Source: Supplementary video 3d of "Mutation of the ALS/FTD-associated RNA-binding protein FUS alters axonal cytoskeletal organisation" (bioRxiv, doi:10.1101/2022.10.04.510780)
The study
The authors inject Xenopus laevis embryos at the four-cell stage, into both dorsal cells, with mRNA encoding GFP alone or GFP fused to wild-type FUS, FUS(P525L) or FUS(16R). FUS(P525L) is an ALS-associated mutant altered in the nuclear localisation sequence; FUS(16R) mimics the hypomethylated FUS of FTD. They then study retinal ganglion cell axons in culture and in the living brain.

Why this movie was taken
It belongs to a set showing the FUS constructs inside cells of live embryos at about stage 45. It shows cells at the back of the spine, where expression is sparse enough to tell single cells apart. The only signal is FUS(P525L)-GFP, shown in grey (brighter means more fusion protein). One panel, a single focal plane, 60 frames 1 s apart (about 1 min), played at 5x speed. Scale bar 20 µm. No clock is printed. The construct is taken from the caption; no label in the frames confirms it.

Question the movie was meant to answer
How is FUS(P525L)-GFP distributed within cells of the live embryo, and does that distribution change over about a minute?

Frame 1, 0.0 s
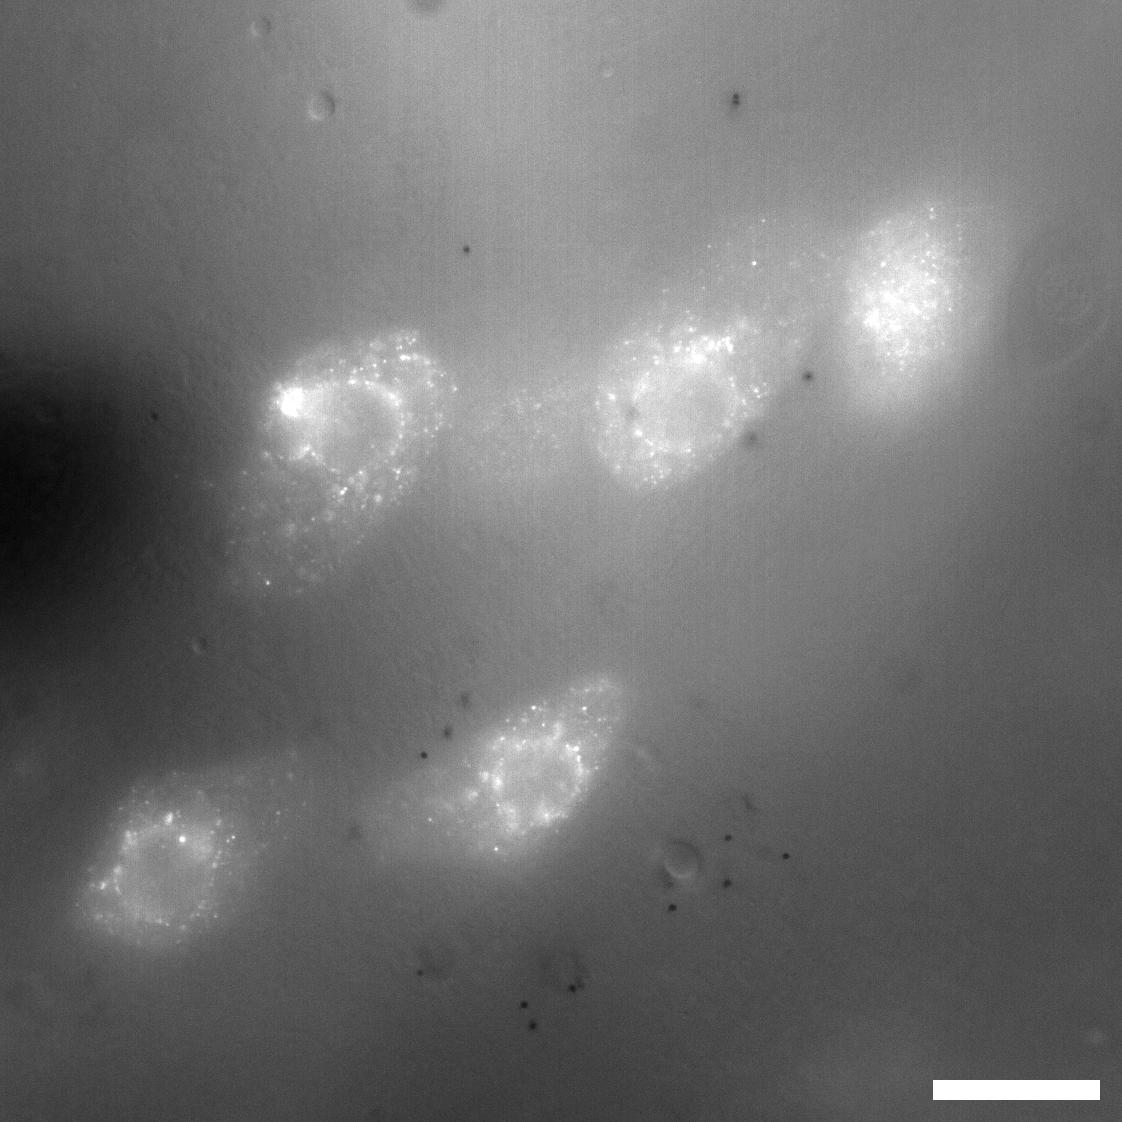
These five cells, scattered at the back of a living tadpole, carry FUS(P525L)-GFP made from mRNA injected days earlier, so what glows is protein that has lasted or is still being made. FUS is an RNA-binding protein with a disordered, self-associating region. It normally shuttles but sits mainly in the nucleus, because transportin (karyopherin-β2) binds its C-terminal PY signal and carries it in. In other systems, P525L weakens that binding several hundredfold and the mutant gathers in cytoplasmic inclusions (PMC3466232); cytoplasmic FUS can also join RNA-rich condensates such as stress granules. The movie asks where the mutant sits here, and whether that arrangement shifts within a minute.

At the start, much of the fusion protein is cytoplasmic. In four cells, a nucleus 10-12 µm across appears as a smoother oval, dimmer than the band of signal ringing it but about as bright as the cytoplasm farther out. The nuclei are therefore not clearly empty, although out-of-focus cytoplasm above and below could supply much of that light. Many puncta, around half a micrometre to a micrometre, crowd the nuclear edge and thin out toward the periphery. One cell also holds a bright mass about 4 µm across beside its nucleus, perhaps an aggregate or clustered puncta. The fifth cell shows no nuclear outline, probably because the focal plane misses its nucleus.

The puncta could be FUS condensates, but vesicles, lysosomes holding degraded fusion protein or autofluorescence could look similar, and one frame cannot separate these.

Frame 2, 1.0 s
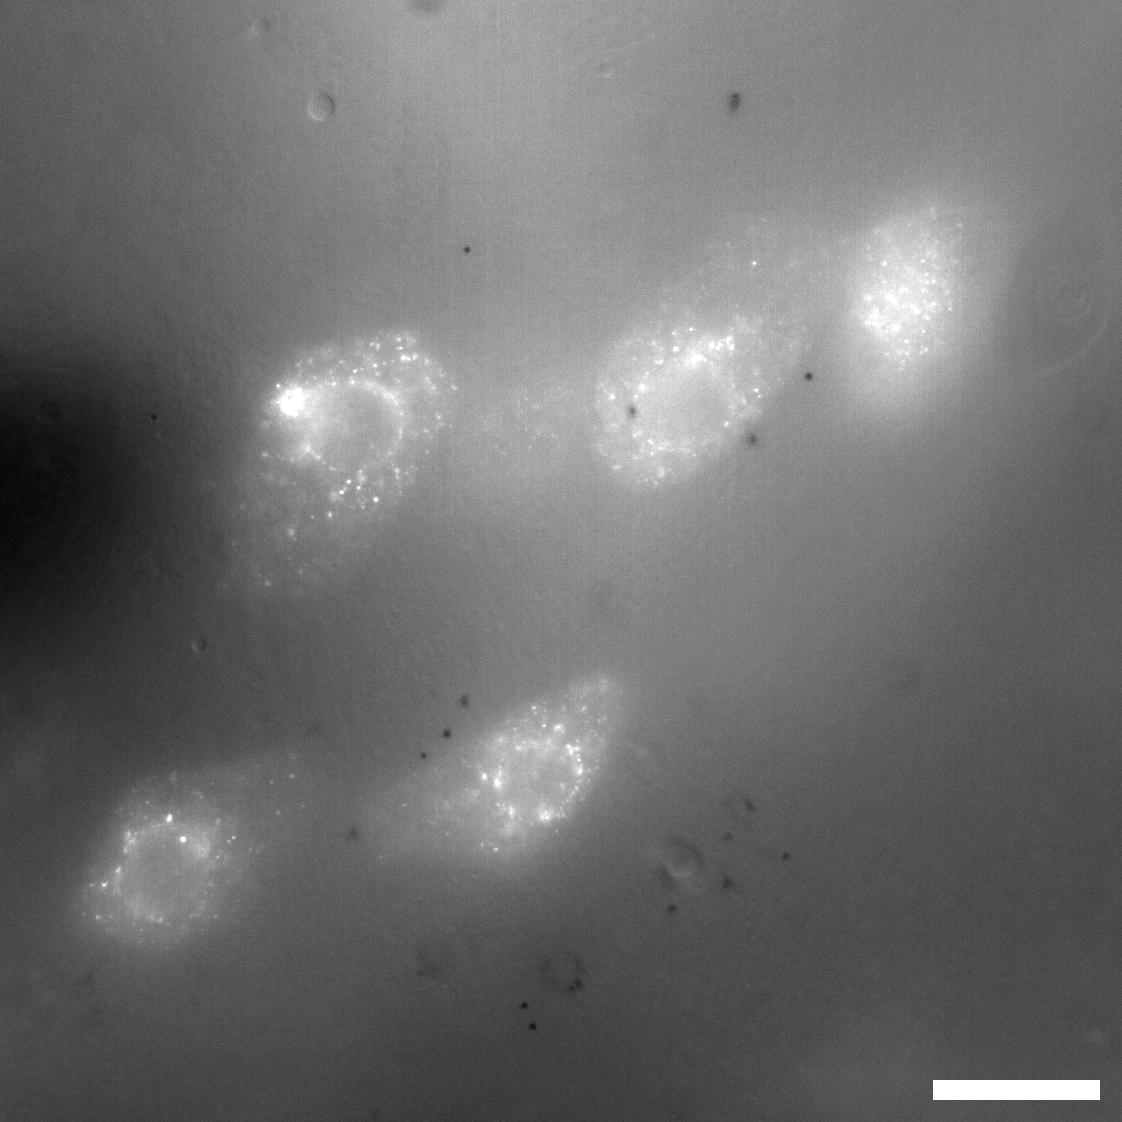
Over this second the cells keep FUS(P525L)-GFP in the same broad arrangement: puncta-rich cytoplasm ringing smoother nuclei, with the large bright mass still beside the same nucleus. That is expected, since bulk import or export through nuclear pores would hardly shift the balance so quickly.

Individual puncta do look different. In the middle cell of the upper row, the cluster against the nucleus is rearranged and some of the granules along the nuclear edge have faded, while in the fifth cell the puncta stand out more crisply. Small dark specks across the field have also changed sharpness, some crisper and others blurrier, so the tissue has probably shifted slightly in depth. These changes therefore can't be read as condensates forming or dissolving. Some puncta may also be jostling in the cytoplasm or being carried along microtubules, but a lone punctum beyond that middle cell's nucleus barely moves, and I see no clear directed run or fusion.

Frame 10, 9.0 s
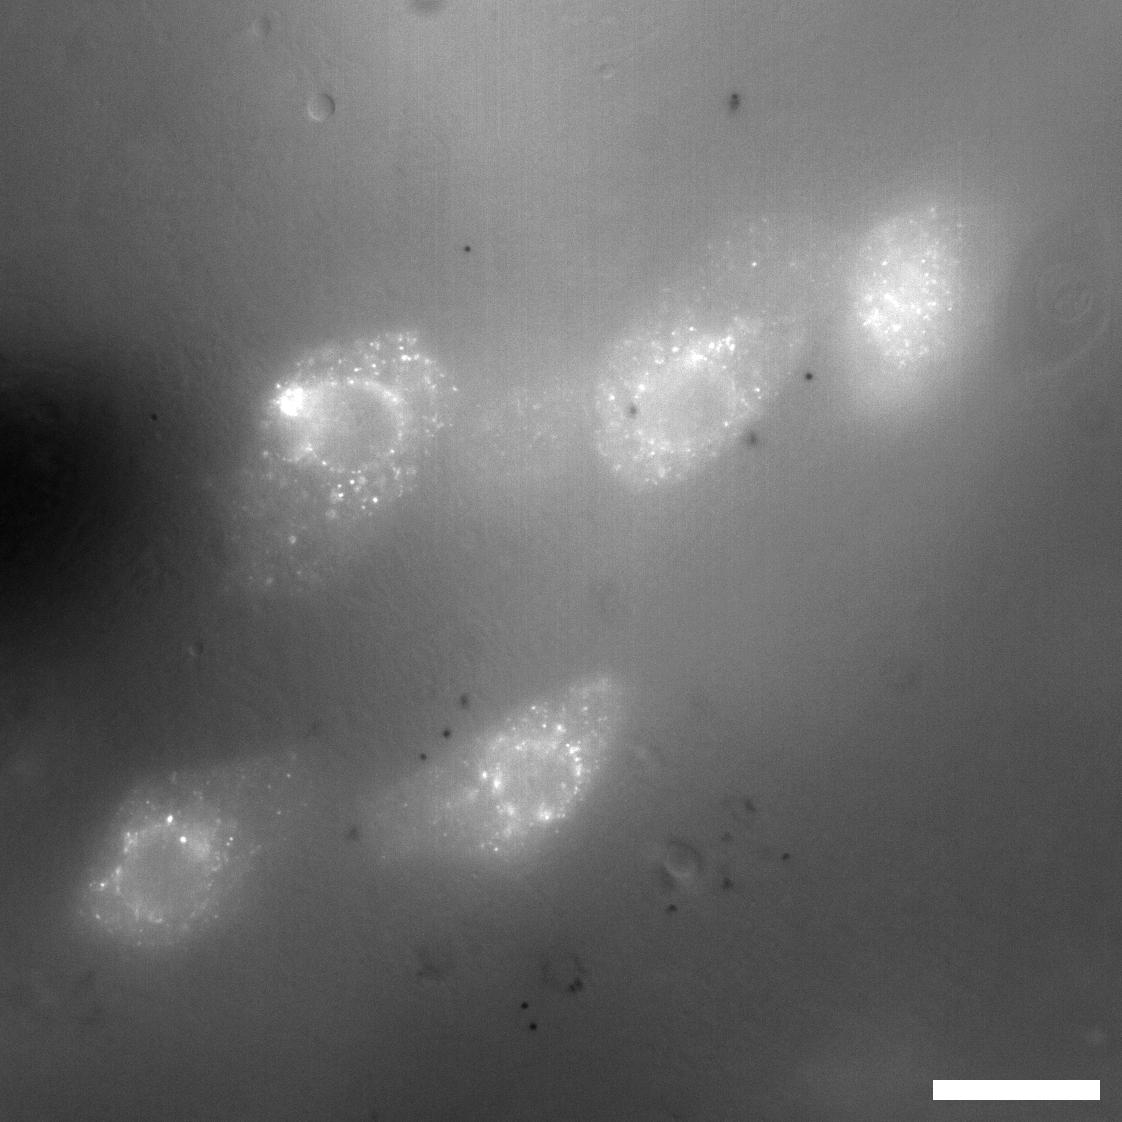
The cells have just been seen at a second depth: by 3-6 s the tissue moves out of the starting plane, and by 9 s it has largely returned with most FUS(P525L)-GFP puncta in their old places. While it is away, the nuclear outlines of the two lower cells narrow by about a micrometre, the rim of the upper middle nucleus breaks up, and more puncta lie across the lower right nucleus. That is what a plane nearer the top or bottom of each nucleus would show if puncta cover it on all sides, so the perinuclear ring is probably a slice through a shell. In the upper middle cell, the lone punctum beyond the nucleus fades by about 4 s and is back in the same place by 9 s. Dark specks blur or sharpen on the same schedule, so such fading is not condensate dissolution.

The brightest puncta in the two lower cells, and the large juxtanuclear mass, are back where they were. They are probably held by crowding, cytoskeleton or organelles. Lasting structure doesn't mean a solid one: in other systems, FUS condensates can persist while their molecules exchange. The puncta below the nucleus in the cell with the large mass behave differently. Even while focus holds steady at 3-6 s, their arrangement changes faster than in the other cells, so some local movement there is probably real. I can't trace a sustained run, fusion or fission.

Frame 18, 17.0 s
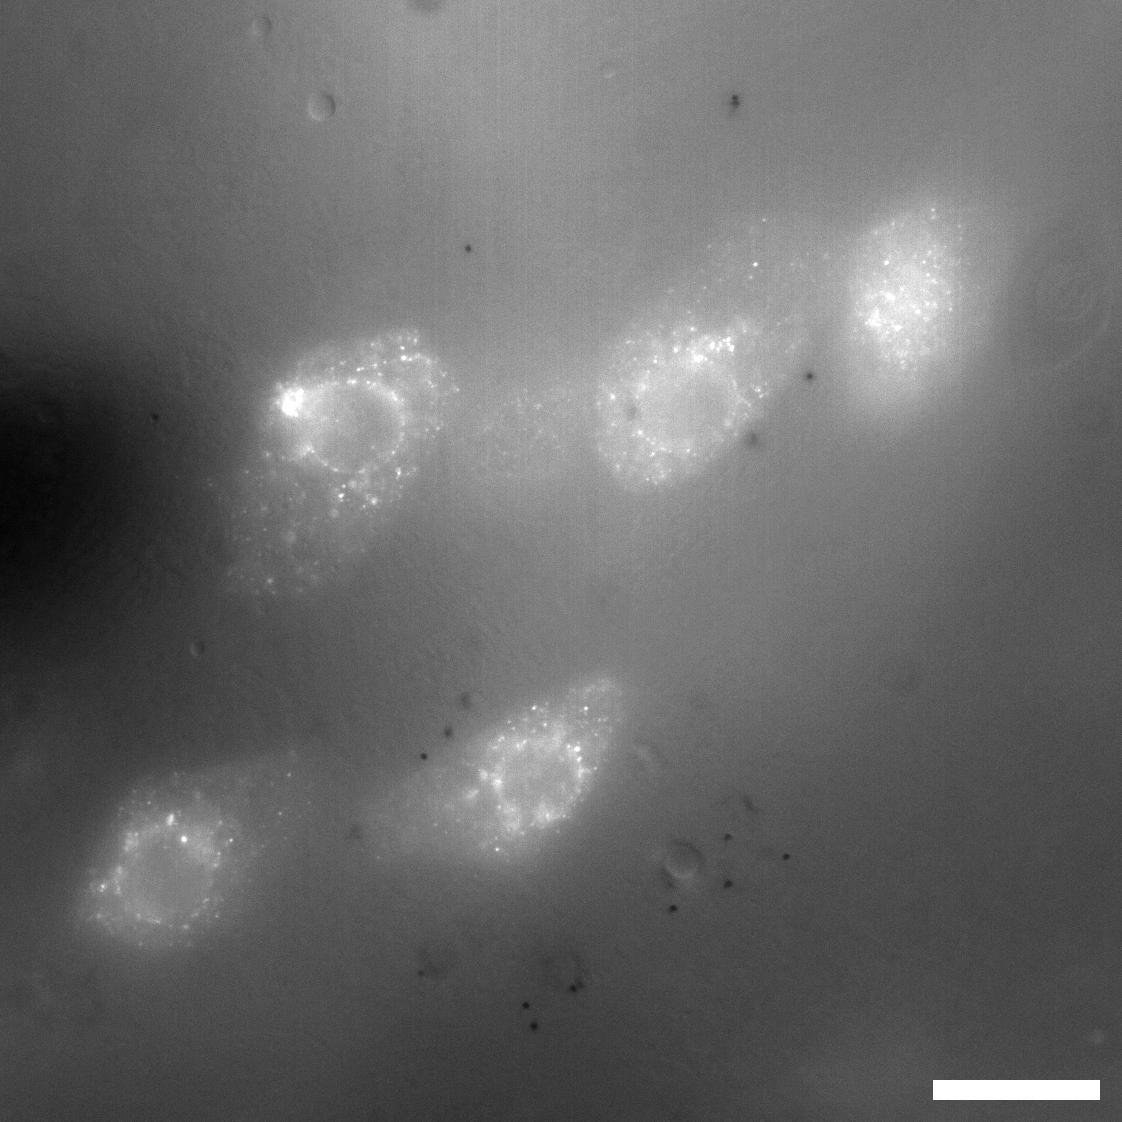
The cells still keep FUS(P525L)-GFP in cytoplasmic puncta ringing smoother nuclei, with no visible net shift between the compartments. A slightly different depth of tissue is now in focus: one dark speck over the middle upper cell blurs by 10 s, while others near the lower cells sharpen, and from about 11 s the plane is nearly steady.

This new plane shows more of the cell with the large mass. Its nucleus has a thin, beaded rim, so some fusion protein lies close to the nuclear envelope, perhaps as puncta pressed against it or in adjacent organelles. Fine puncta also resolve in the cytoplasm stretching away below the nucleus, so part of the earlier thinning toward the periphery reflected focus.

The large mass stays put but begins to look lobed, which favours a cluster of several bodies. One of the two brightest puncta in the lower left cell also keeps its place; its neighbour dims as the plane changes at 10-11 s, which focus explains. That persistence suggests many puncta are confined or tethered. The group below the first nucleus is again the exception, rearranging faster than puncta elsewhere although focus is steady. I still can't follow a clear directed run or fusion.

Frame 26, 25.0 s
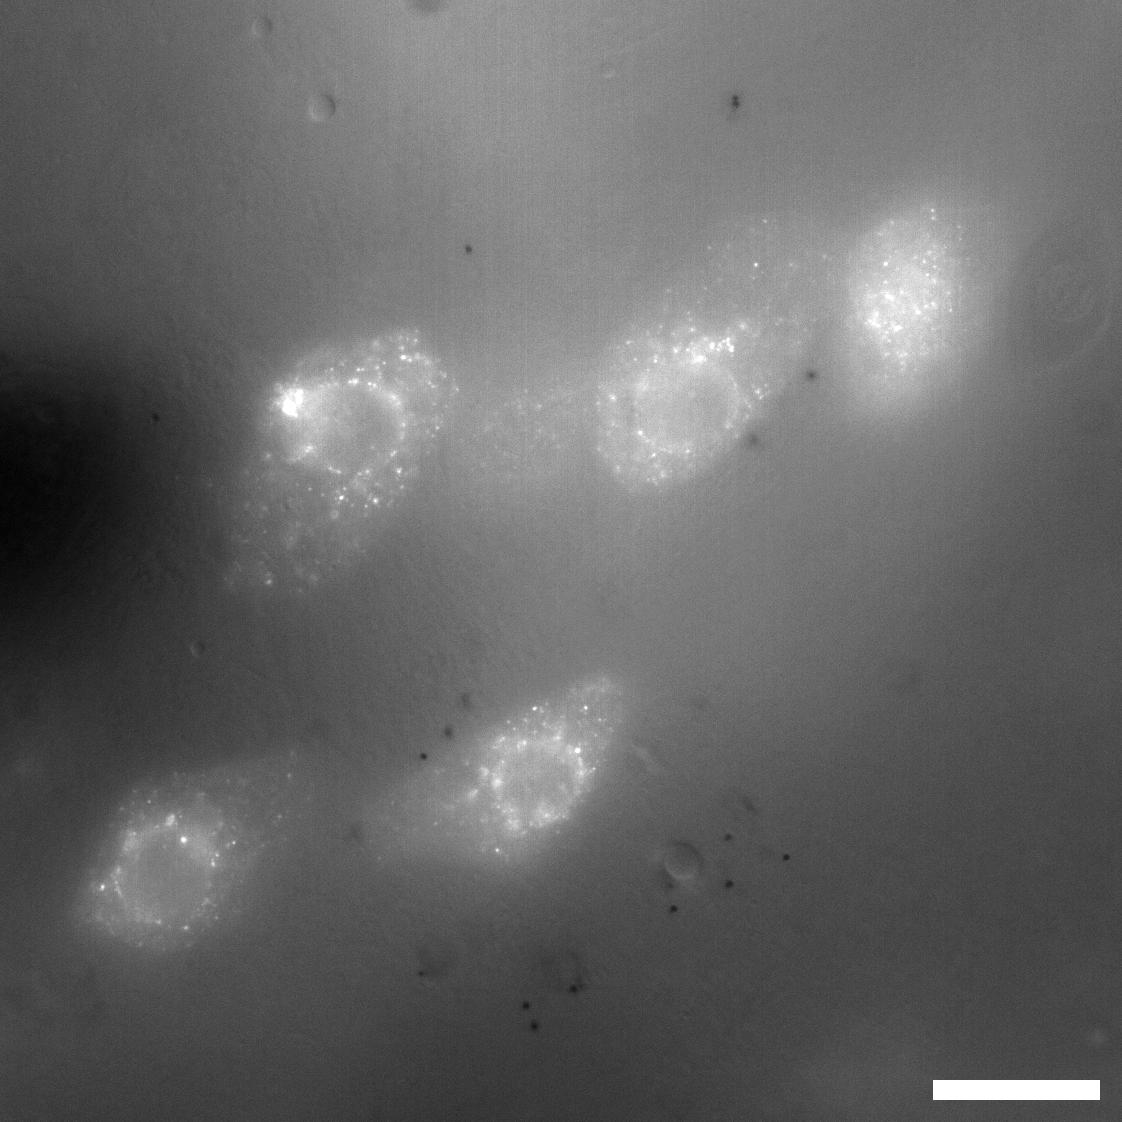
The cells maintain the same distribution: FUS(P525L)-GFP stays in cytoplasmic puncta ringing smoother nuclei, and neither the large juxtanuclear mass nor the brightest puncta in the lower cells relocate. Over 25 s, then, any exchange across the nuclear envelope is either balanced or too slow to see here.

The middle upper cell now shows its nuclear edge more clearly, with a string of puncta along the side facing the fifth cell, and its bright juxtanuclear cluster resolves into separate granules. A last trace of the dark speck over this nucleus disappears between 18 and 20 s, so a small depth shift probably accounts for this rather than new assembly. Even so, puncta lining the nucleus are not peculiar to the cell with the large mass, and that mass itself now resolves into at least two lobes.

With focus this steady, most puncta near the nuclei shift by only about 0.1-0.2 µm over 8 s, as if caged. Those below the nucleus of the cell with the mass wander further, roughly 0.3 µm. That motion is local and undirected, as jostling in looser cytoplasm would be.

Fine puncta also lie between these two cells, probably in a thin, spread part of their cytoplasm. The mutant protein therefore seems to reach well beyond the perinuclear crowd. I still can't trace a directed run, fusion or fission.

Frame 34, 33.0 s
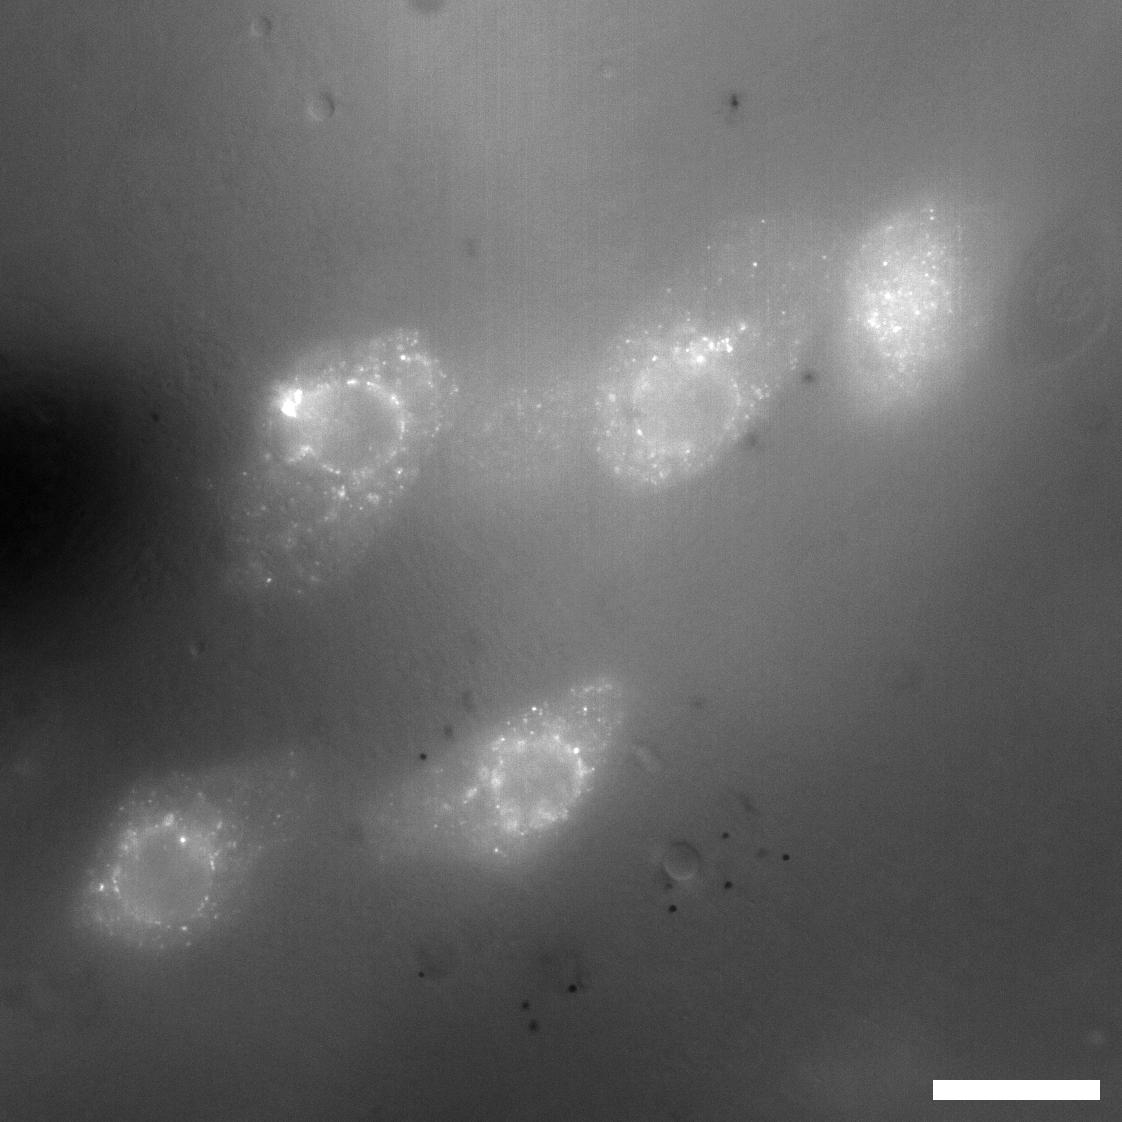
The cells still hold FUS(P525L)-GFP in the cytoplasm, and the lower left cell now shows the nuclear boundary more clearly: a fine beaded rim encloses a smooth interior without distinct puncta. A dark speck over the middle upper nucleus comes into view around 29-30 s and fades by 33 s, while another nearby blurs, so focus is still drifting and the rim was probably there already.

Beaded rims now appear in several cells. The beads are too coarse and sparse to be individual nuclear pores, so perinuclear condensates or organelles are likelier than protein queuing for import. The nucleus is smooth but not dark: its signal is at least as bright as the cytoplasm outside the rim. Some mutant FUS may therefore be dispersed inside, though haze from cytoplasm above and below contributes. In other work, abundant nuclear RNA helps keep FUS soluble, which might play a part here.

The large mass, the brightest lower-cell puncta and the lone punctum beyond the middle nucleus stay put. Smaller puncta below the first nucleus look rearranged; some of that is refocusing since 29 s, but this group was already shifting faster than the others while focus held.

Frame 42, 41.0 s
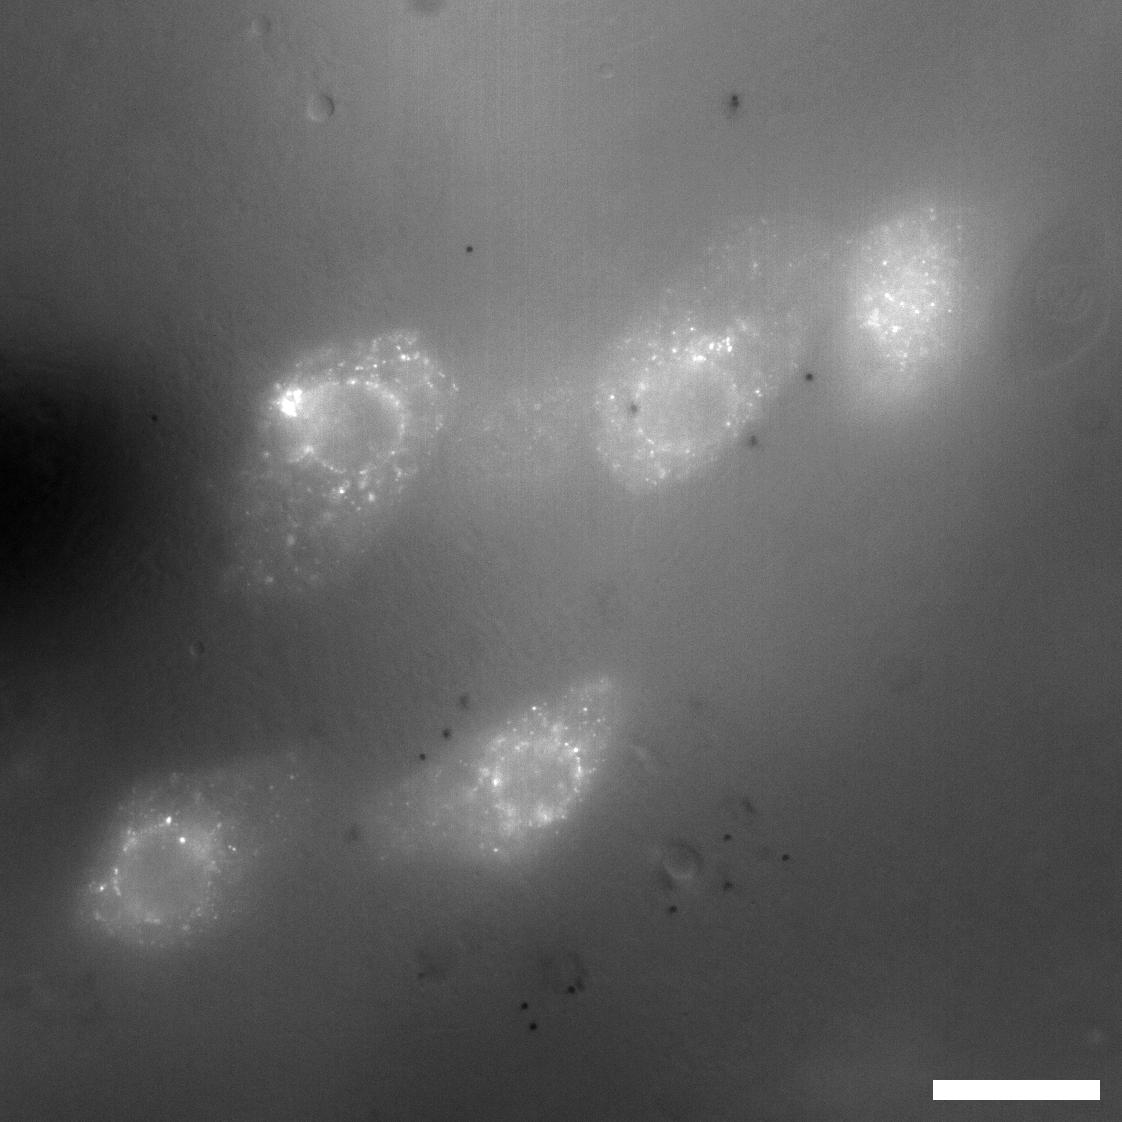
The cells still keep FUS(P525L)-GFP in perinuclear and cytoplasmic puncta, with no visible net movement into or out of the nuclei. In the lower left cell, a punctum on the nuclear edge that was blurred at 33 s is bright and compact again, about 3 µm from its bright neighbour. It is probably the one that dimmed by 17 s, and its return in place argues that focus, not dissolution, dimmed it.

Neither punctum has drifted toward the other, which fits tethering or confinement by crowded cytoplasm. Because they never touch, their failure to fuse says nothing about whether they are liquid or solid.

The lone punctum beyond the middle upper nucleus and the fine puncta around it fade as dark specks near that cell sharpen, so the mutant protein has probably not left that thin cytoplasm. The cell with the large mass shows its puncta below the nucleus more crisply, some in a changed pattern, but I can't trace a directed run.

